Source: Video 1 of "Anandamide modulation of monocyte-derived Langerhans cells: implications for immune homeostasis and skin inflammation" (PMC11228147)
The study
The authors differentiate human blood monocytes into Langerhans-like cells (moLCs) over 5 days with GM-CSF, TGF-β, TNFα and IL-4, and test what the endocannabinoid anandamide does to their markers, cytokine production, calcium, gene expression and ability to activate T cells.

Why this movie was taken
It belongs to a set of four calcium recordings: vehicle (0.1% ethanol), 10 µM anandamide, the TLR3 and TLR7/8 agonists p(I:C) plus CL075, and all three compounds together. The file has no caption or label; from the file order it is probably the vehicle control, but this is not certain. Living moLCs in an Ibidi channel slide are loaded with Fluo-4 (grey, brighter when intracellular calcium rises) and filmed in one field on an Olympus IX-81 microscope. The methods state one image per second for 5 min, with the compound added at about 1 min; this file has 194 frames, so its exact timing is unsure. There is no printed clock or scale bar.

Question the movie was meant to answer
Does the Fluo-4 signal of the cells change during the recording, and if so, in which cells and when?

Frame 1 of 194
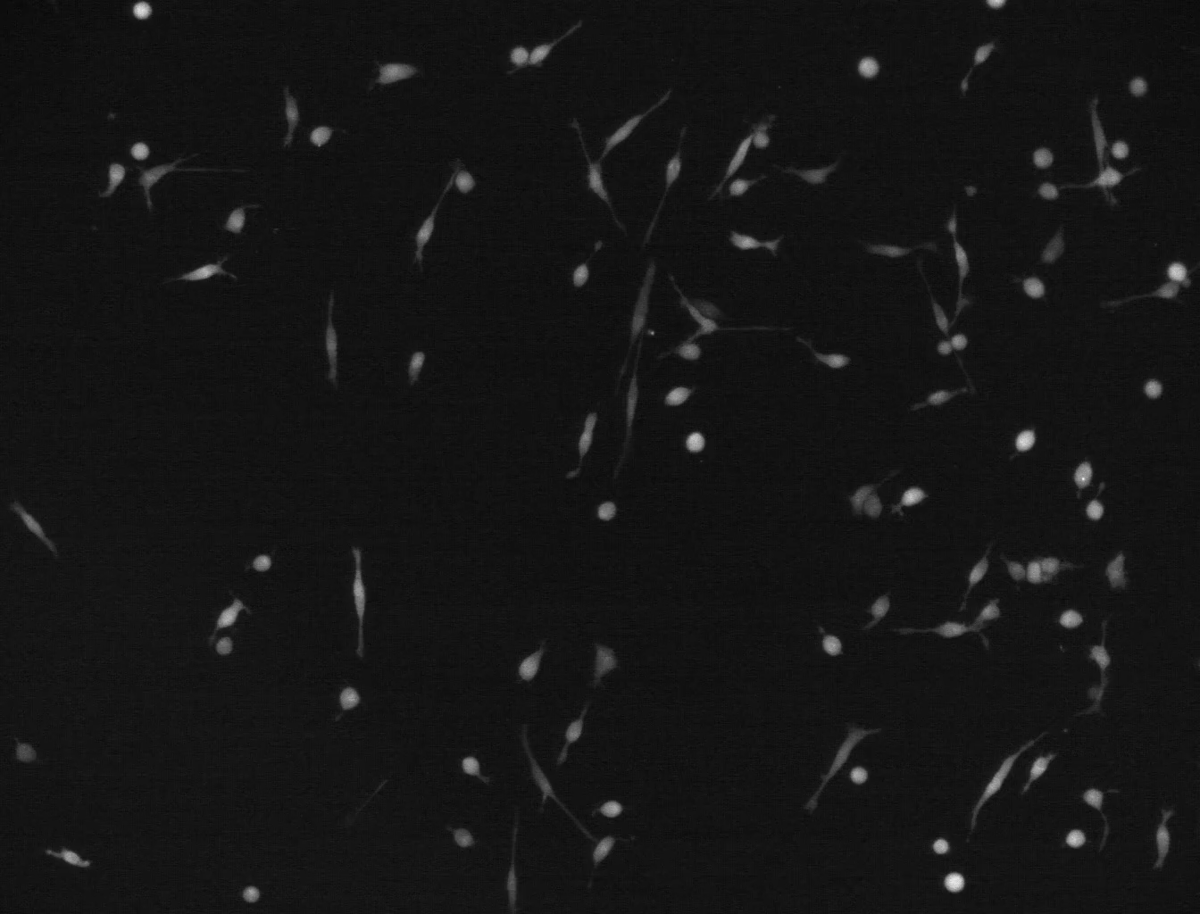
These are Langerhans-like cells, made from blood monocytes by five days of cytokines to model the antigen-sampling dendritic cells of the epidermis. In immune cells generally, pumps hold resting cytosolic calcium near 100 nM, far below the levels in the endoplasmic reticulum and the medium. Receptors that trigger IP3 release the stored calcium, and store-operated or TRP channels admit more from outside. Such rises can feed into motility, cytokine genes and maturation. Anandamide could act through cannabinoid receptors or TRPV1. The TLR3 and TLR7/8 ligands signal mainly from endosomes through adaptor proteins, but calcium entry is not excluded: in human dendritic cells, LPS and zymosan quickly open store-operated entry (PMC3659124). If this is the ethanol control, it tests whether solvent, addition and illumination alone disturb calcium.

The cells are spread singly or in small clusters. Holding Fluo-4 means that most of them probably have intact membranes and active esterases, though any cell without dye would not be seen. Their shapes are mixed: some are round, others are spindle-shaped or extend long, thin processes, which suggests differing adhesion and polarity. Round cells are generally brighter than stretched ones, but Fluo-4 is not ratiometric, so a thicker body or more dye could explain this without higher calcium. One frame cannot establish rest, so each cell must serve as its own baseline.

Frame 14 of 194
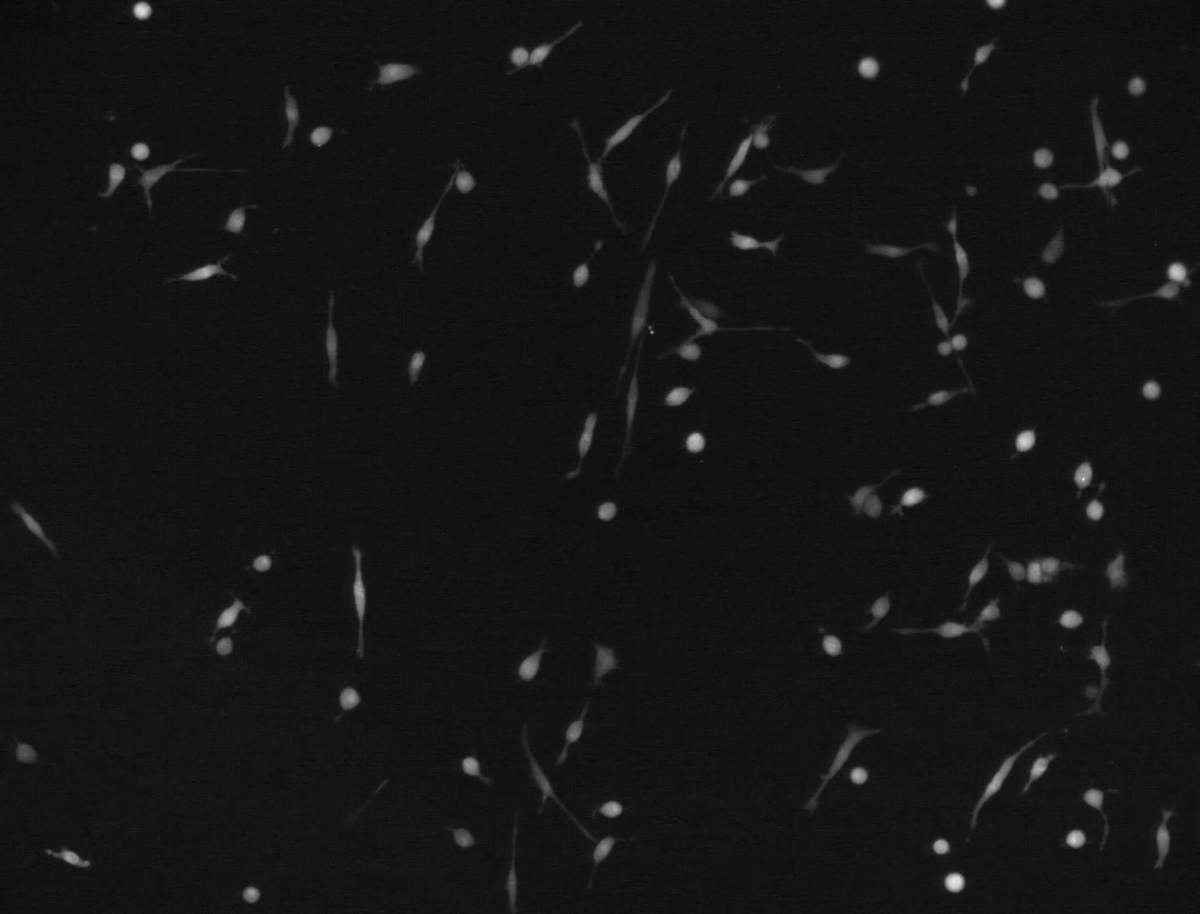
The cells hold their calcium steady over this interval. The typical cell's Fluo-4 changes by less than half a percent across these frames, no cell ends more than a tenth above its starting level, and round and stretched cells keep their relative brightness. What we see is therefore probably resting cytosol in which pumps balance leak. If the stated timing holds, the compound has not yet been added, making this the baseline for each cell. Spontaneous whole-cell transients lasting several seconds should have appeared as single cells brightening, and none is evident here. Very small or local signals could still escape detection at this magnification.

The spindle-shaped cells and their long processes stay in place, consistent with firm adhesion. A couple of isolated round cells near the edge shift slightly, by about a tenth of their width, without brightening. They are probably loosely attached and nudged by the medium, although slow crawling is possible. The steady signal also argues against rapid dye leakage or strong bleaching so far.

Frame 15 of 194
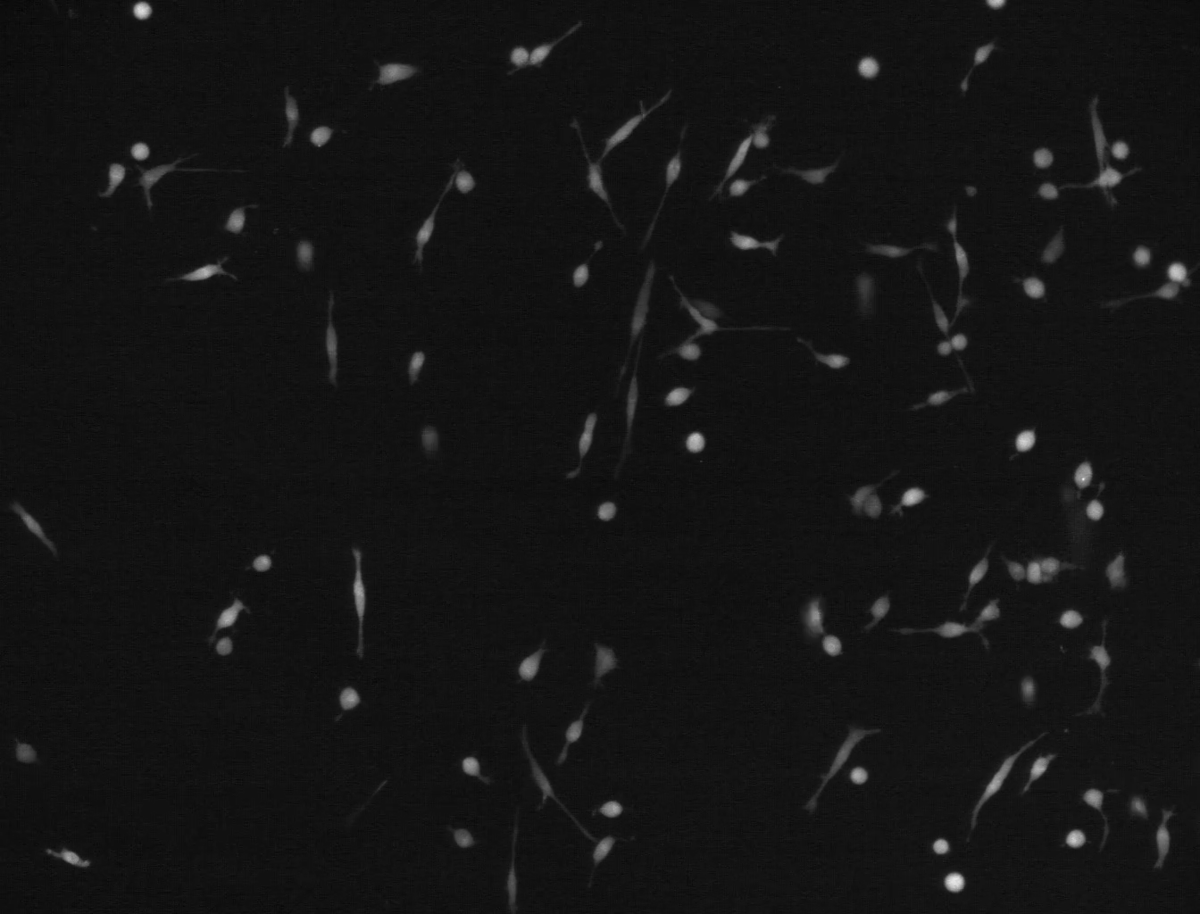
Fluid is now moving through the channel and sweeping weakly held cells along, while firmly attached cells keep their calcium steady. Several blurred cells, most of them drawn out along one shared axis, appear in formerly empty spaces within a single frame. Three isolated round cells and a faint one beside a stretched cell are missing from their places. Crawling could not carry so many cells this far so fast, and the new bright spots are arriving cells, not calcium responses. The faint light of the medium itself also starts to fall, most strongly on the side the drifting cells come from, so fresh solution is probably replacing the old.

This is most likely the compound being added. If so, it comes before the stated one minute at one frame per second, so the file's frames may be spaced differently, and frame 14 closes the baseline.

The spindle-shaped cells and many round ones hold position, so round shape alone does not mean weak adhesion. Piezo1, a shear-sensitive calcium channel, is present in other macrophages and dendritic cells (PMC9712790), but the anchored cells show no clear Fluo-4 rise yet. One frame is too early to exclude a delayed response.

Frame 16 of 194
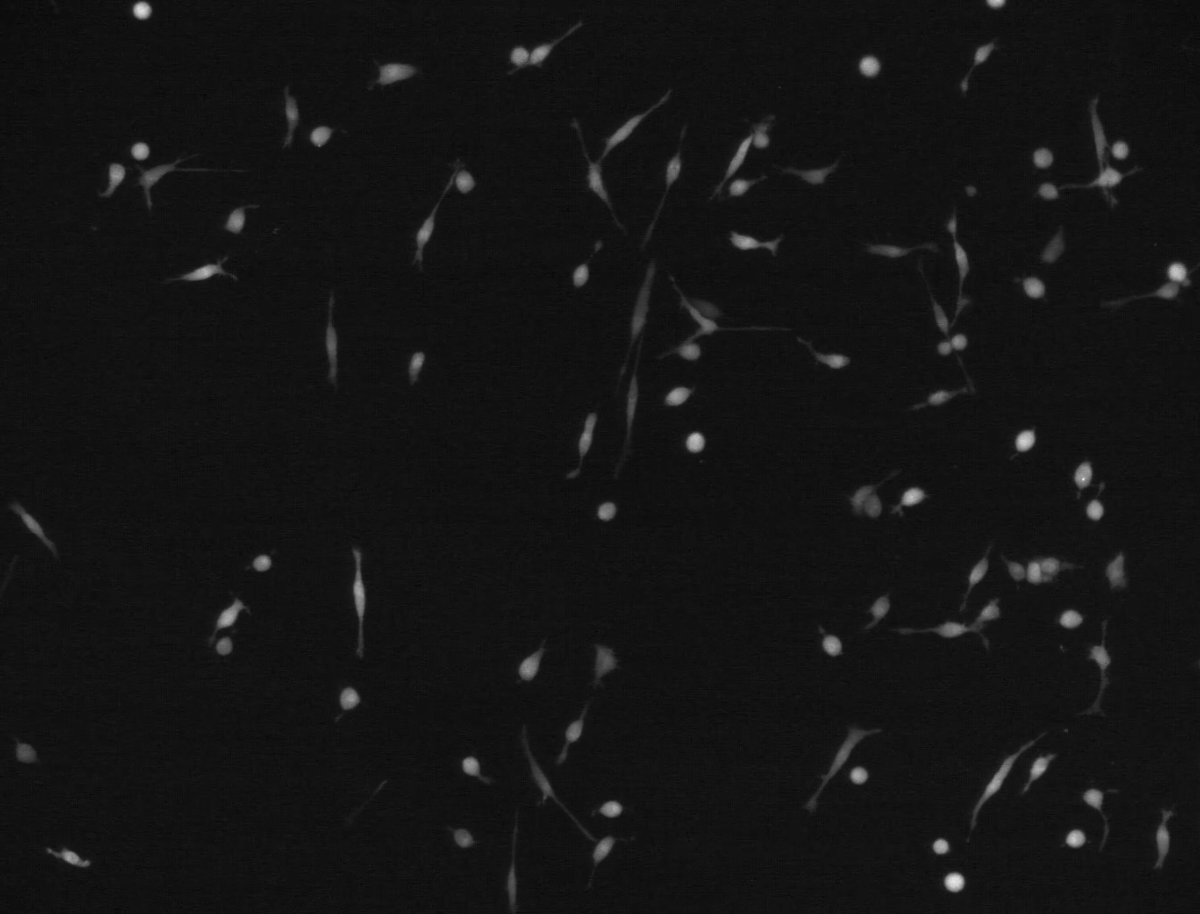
The flow has now carried almost all the drifting cells out of the field, leaving the attached cells with calcium still at rest. The streaked cells of the previous frame have gone at once, as expected for cells suspended in moving fluid, and only one faint streak remains at the edge of the field. A sharply outlined round cell near the bright cell touching a long-tailed neighbour has also gone, as has a small cell near the lower right edge. Their lost light is lost cells, not falling calcium. The medium's own light is still falling as well, so a whole-field Fluo-4 average would mislead here.

The remaining cells, round and spindle-shaped, keep their places, outlines and relative brightness. One isolated round cell leans with the flow by about a tenth of its width without coming loose, so it is probably tethered rather than spread. The long processes of other cells do not retract or bend visibly, so their adhesions probably withstand the shear. Some round cells show short processes that may anchor them; one is now clear of the drifting cell beside it.

Neither the flow nor anything it delivered has triggered a visible calcium rise in the anchored cells within this frame. Slower receptor-driven release remains possible.

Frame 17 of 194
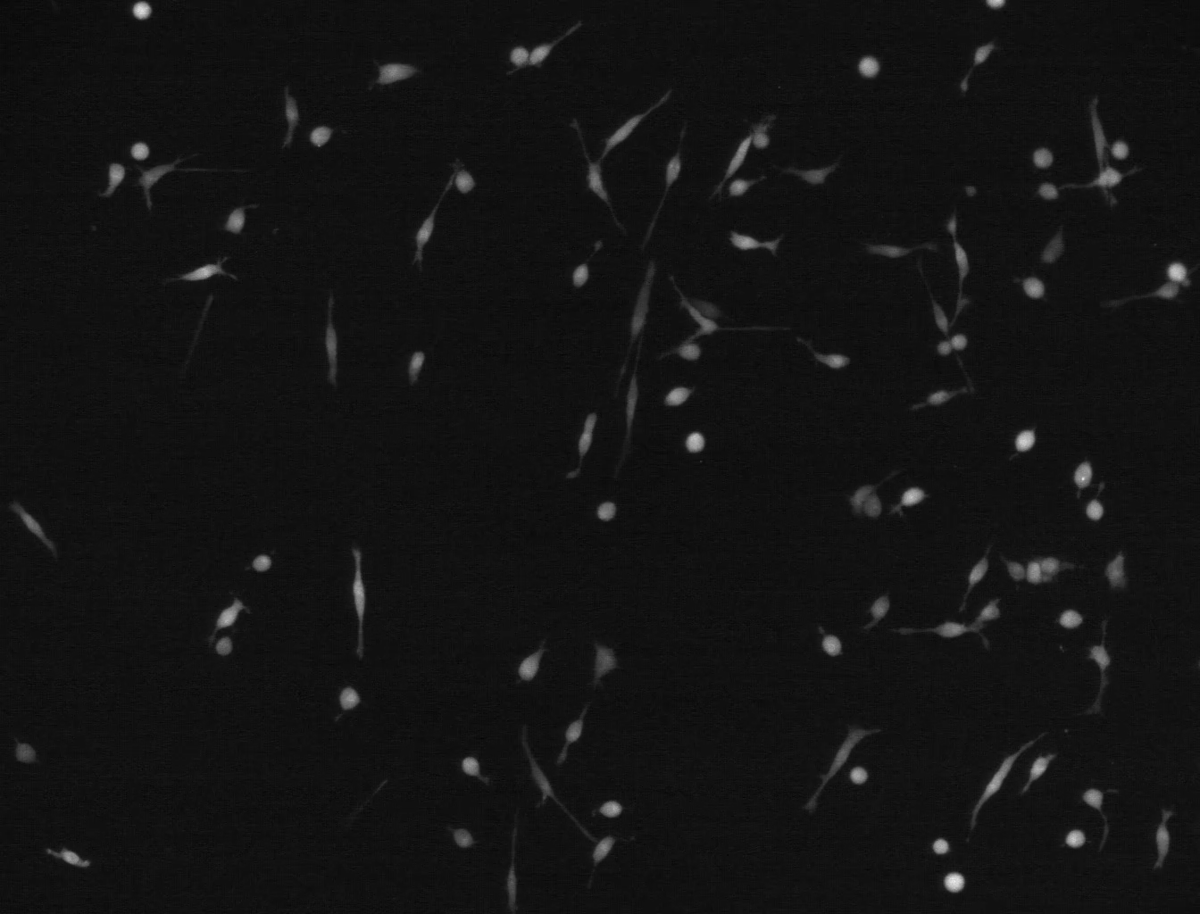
Fluid is still moving through the channel, while the attached cells hold their calcium at rest. A faint, straight streak has appeared in open space beneath a bright branched cell. It has no cell body and spans several cell widths, so it is most likely a drifting cell or fragment smeared during the exposure, its light spread thin by its speed. A cell could not grow so long a process in one frame, and the streak is not a calcium signal.

The faint streak at the edge of the field in frame 16 has gone. With only one new streak, most weakly held cells have probably already been cleared, or the flow is easing. The medium's faint light is now about a tenth lower than before the flow, which suggests that fresh solution has reached this field. The round cell that leaned in frame 16 is returning to its place, so it was held elastically.

The anchored cells, including those nearest the streak, keep their positions and processes. They lose only the small amount of light that the medium loses, so continued flow has not visibly triggered calcium entry or release, though a delayed response remains open.

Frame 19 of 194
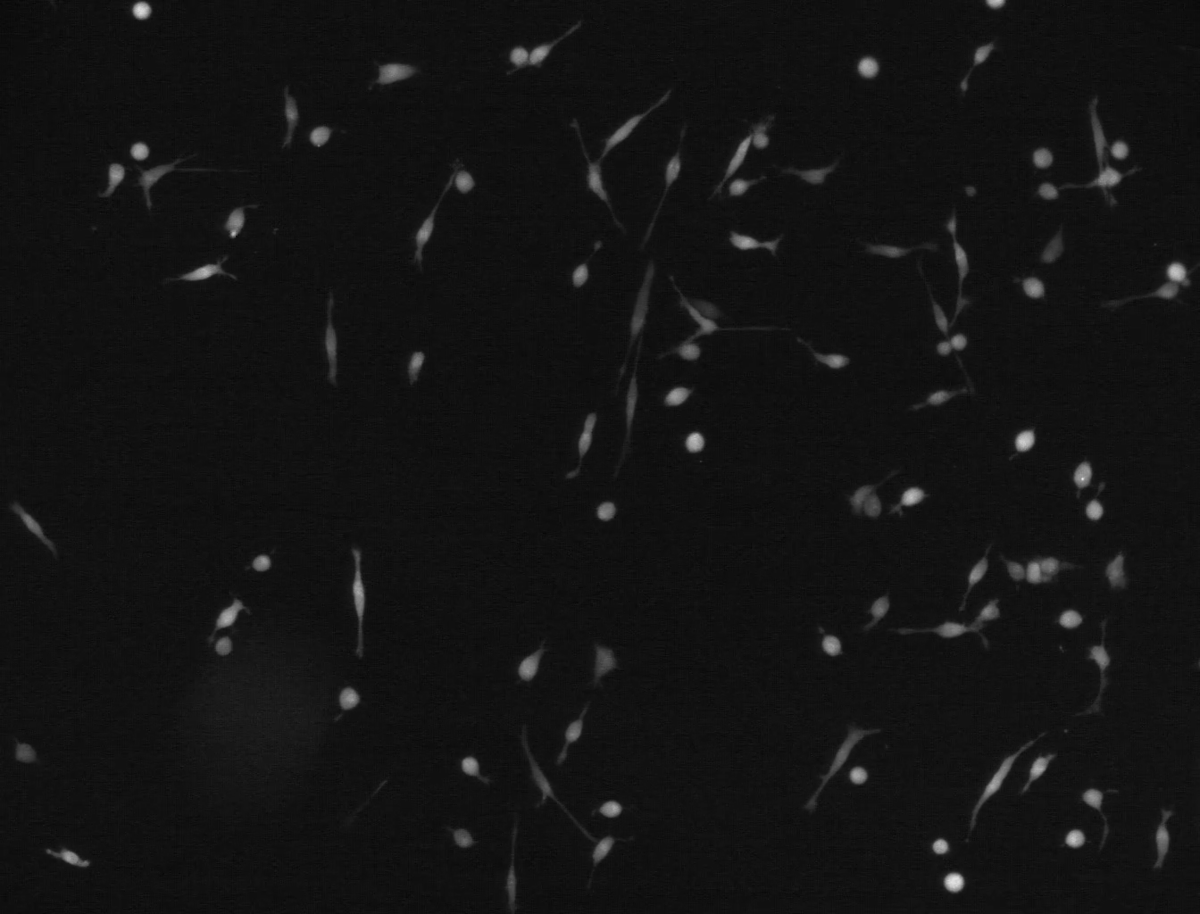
The flow is probably easing, and the attached cells still hold their calcium at rest. The streak beneath the branched cell has gone, confirming that it was something drifting. A short bright mark then appears farther along the same line, and now a compact spot sits at the edge of the cell just above. This is probably one particle, a cell fragment or small piece of debris, slowing down as it reaches that cell. Because the mark lay outside the cell first, and the cell body has not brightened, the spot is unlikely to be a local calcium signal.

A broad, faint glow now spreads over empty ground between two groups of attached cells. It is probably a suspended cell far above the focal plane. Dye-loaded material therefore still passes overhead and could lift the readings of cells beneath it without any change in their calcium.

Elsewhere, the anchored cells keep their processes and Fluo-4 brightness, so neither the flow nor whatever it delivered has yet produced a visible response.

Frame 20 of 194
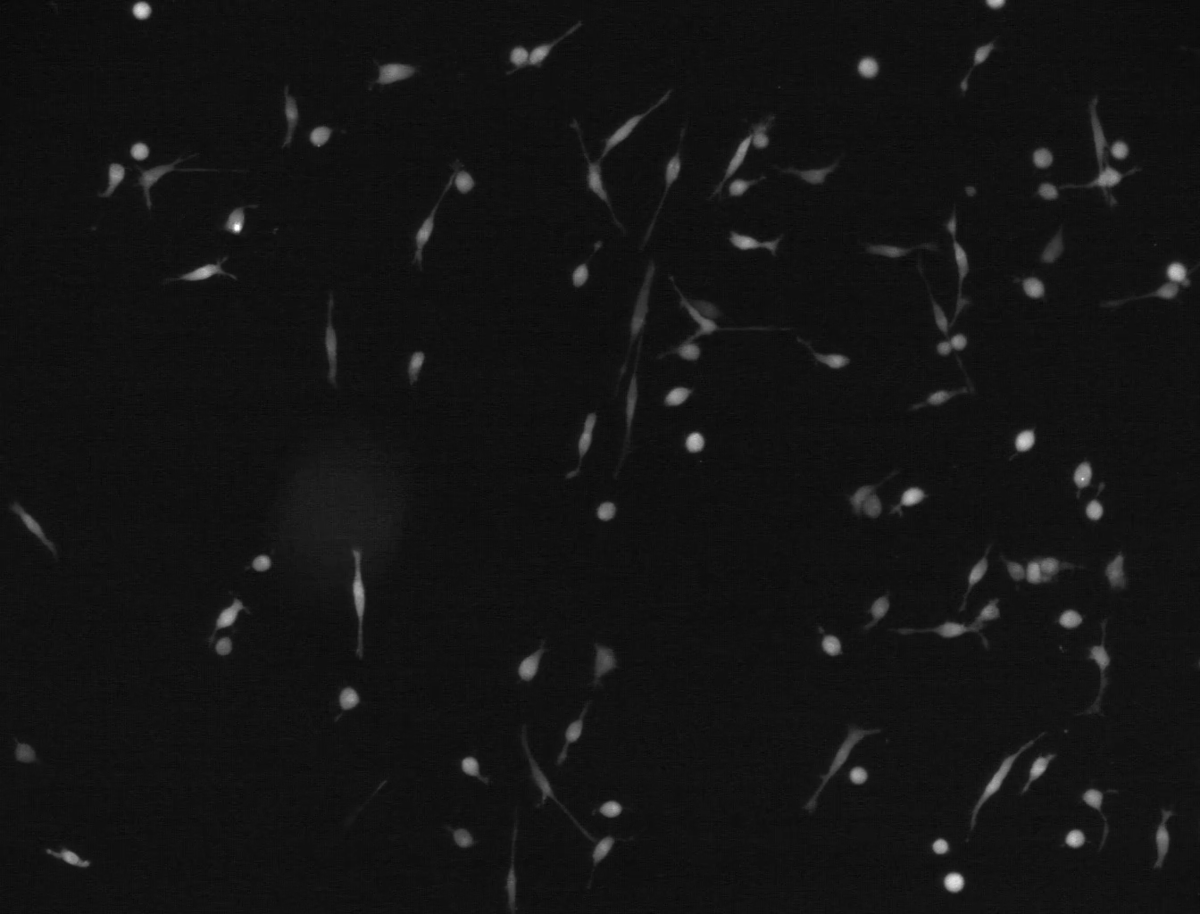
The attached cells still hold their calcium at rest while residual fluid carries a suspended cell, or a small clump, above them. The broad glow has jumped roughly ten cell-body widths in one frame, from beside the small cluster to just beyond the tip of the lone spindle-shaped cell. A calcium wave would need connected cells to spread through, and this ground is empty, so the move supports the earlier reading of a dye-loaded object far above focus. Medium is therefore still moving, although few objects now pass.

The neighbouring spindle-shaped and round cells do not visibly brighten, either where the glow left or where it arrived. The one sharper change is a compact spot at the lower edge of a small cell, which has grown brighter while the rest of its body has not. An attached particle shifting or coming into focus explains this best, but a local calcium signal cannot be fully excluded. No population response has begun.

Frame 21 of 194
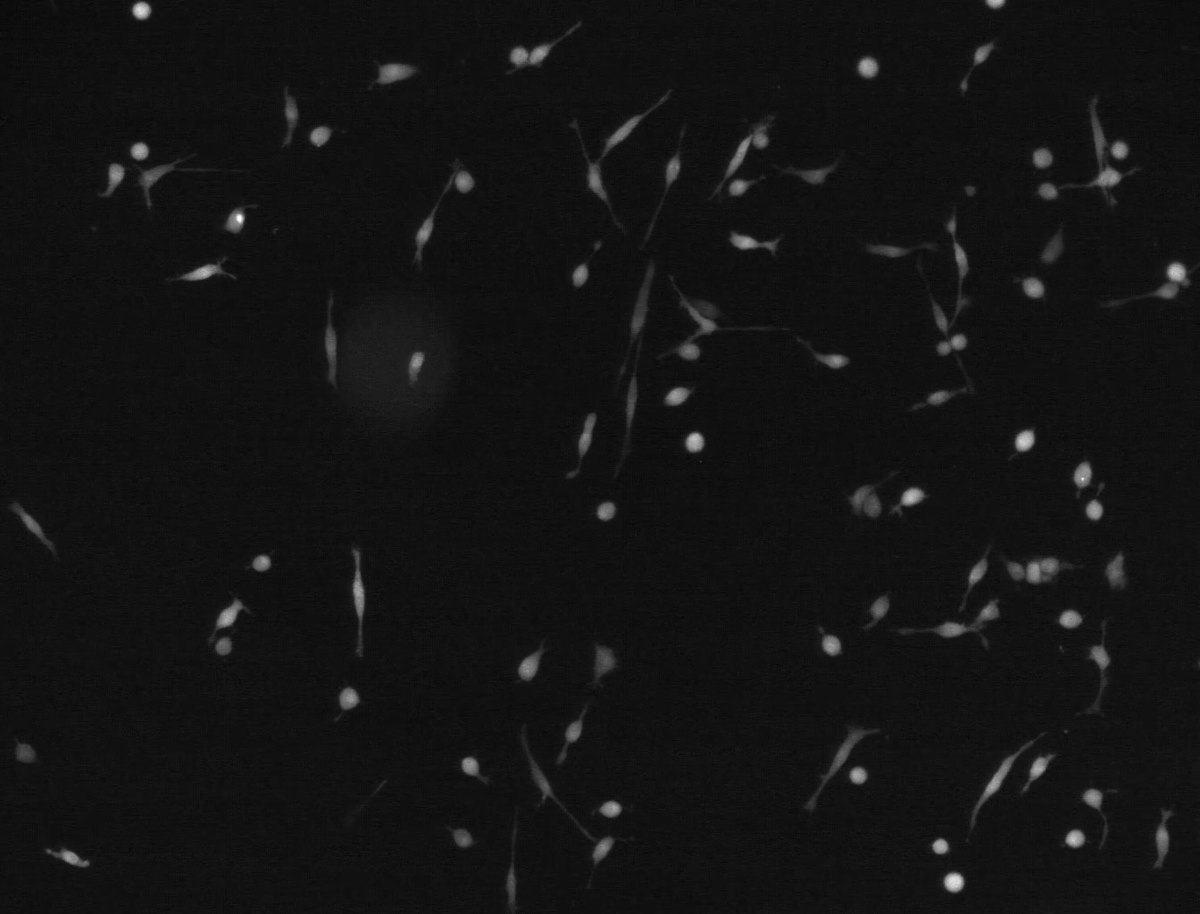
The attached cells still rest at steady calcium while slow residual flow carries material past them. The broad glow has moved about eight cell-body widths, from the tip of the lone spindle-shaped cell to the ground between another spindle-shaped cell and a small oval one. Its faint light lies over the oval cell, so any small gain in that cell's reading would be added background, not calcium.

The compact bright spot has shifted from the lower edge of its cell to the upper part, about half a body width, in nearly the same direction as the glow. That shared direction favours a particle rolling over the cell surface, pushed by the medium. A moving vesicle or local calcium signal is less likely, and the rest of the cell stays unchanged.

Nearby cells keep their processes and Fluo-4 brightness, so no response has begun.

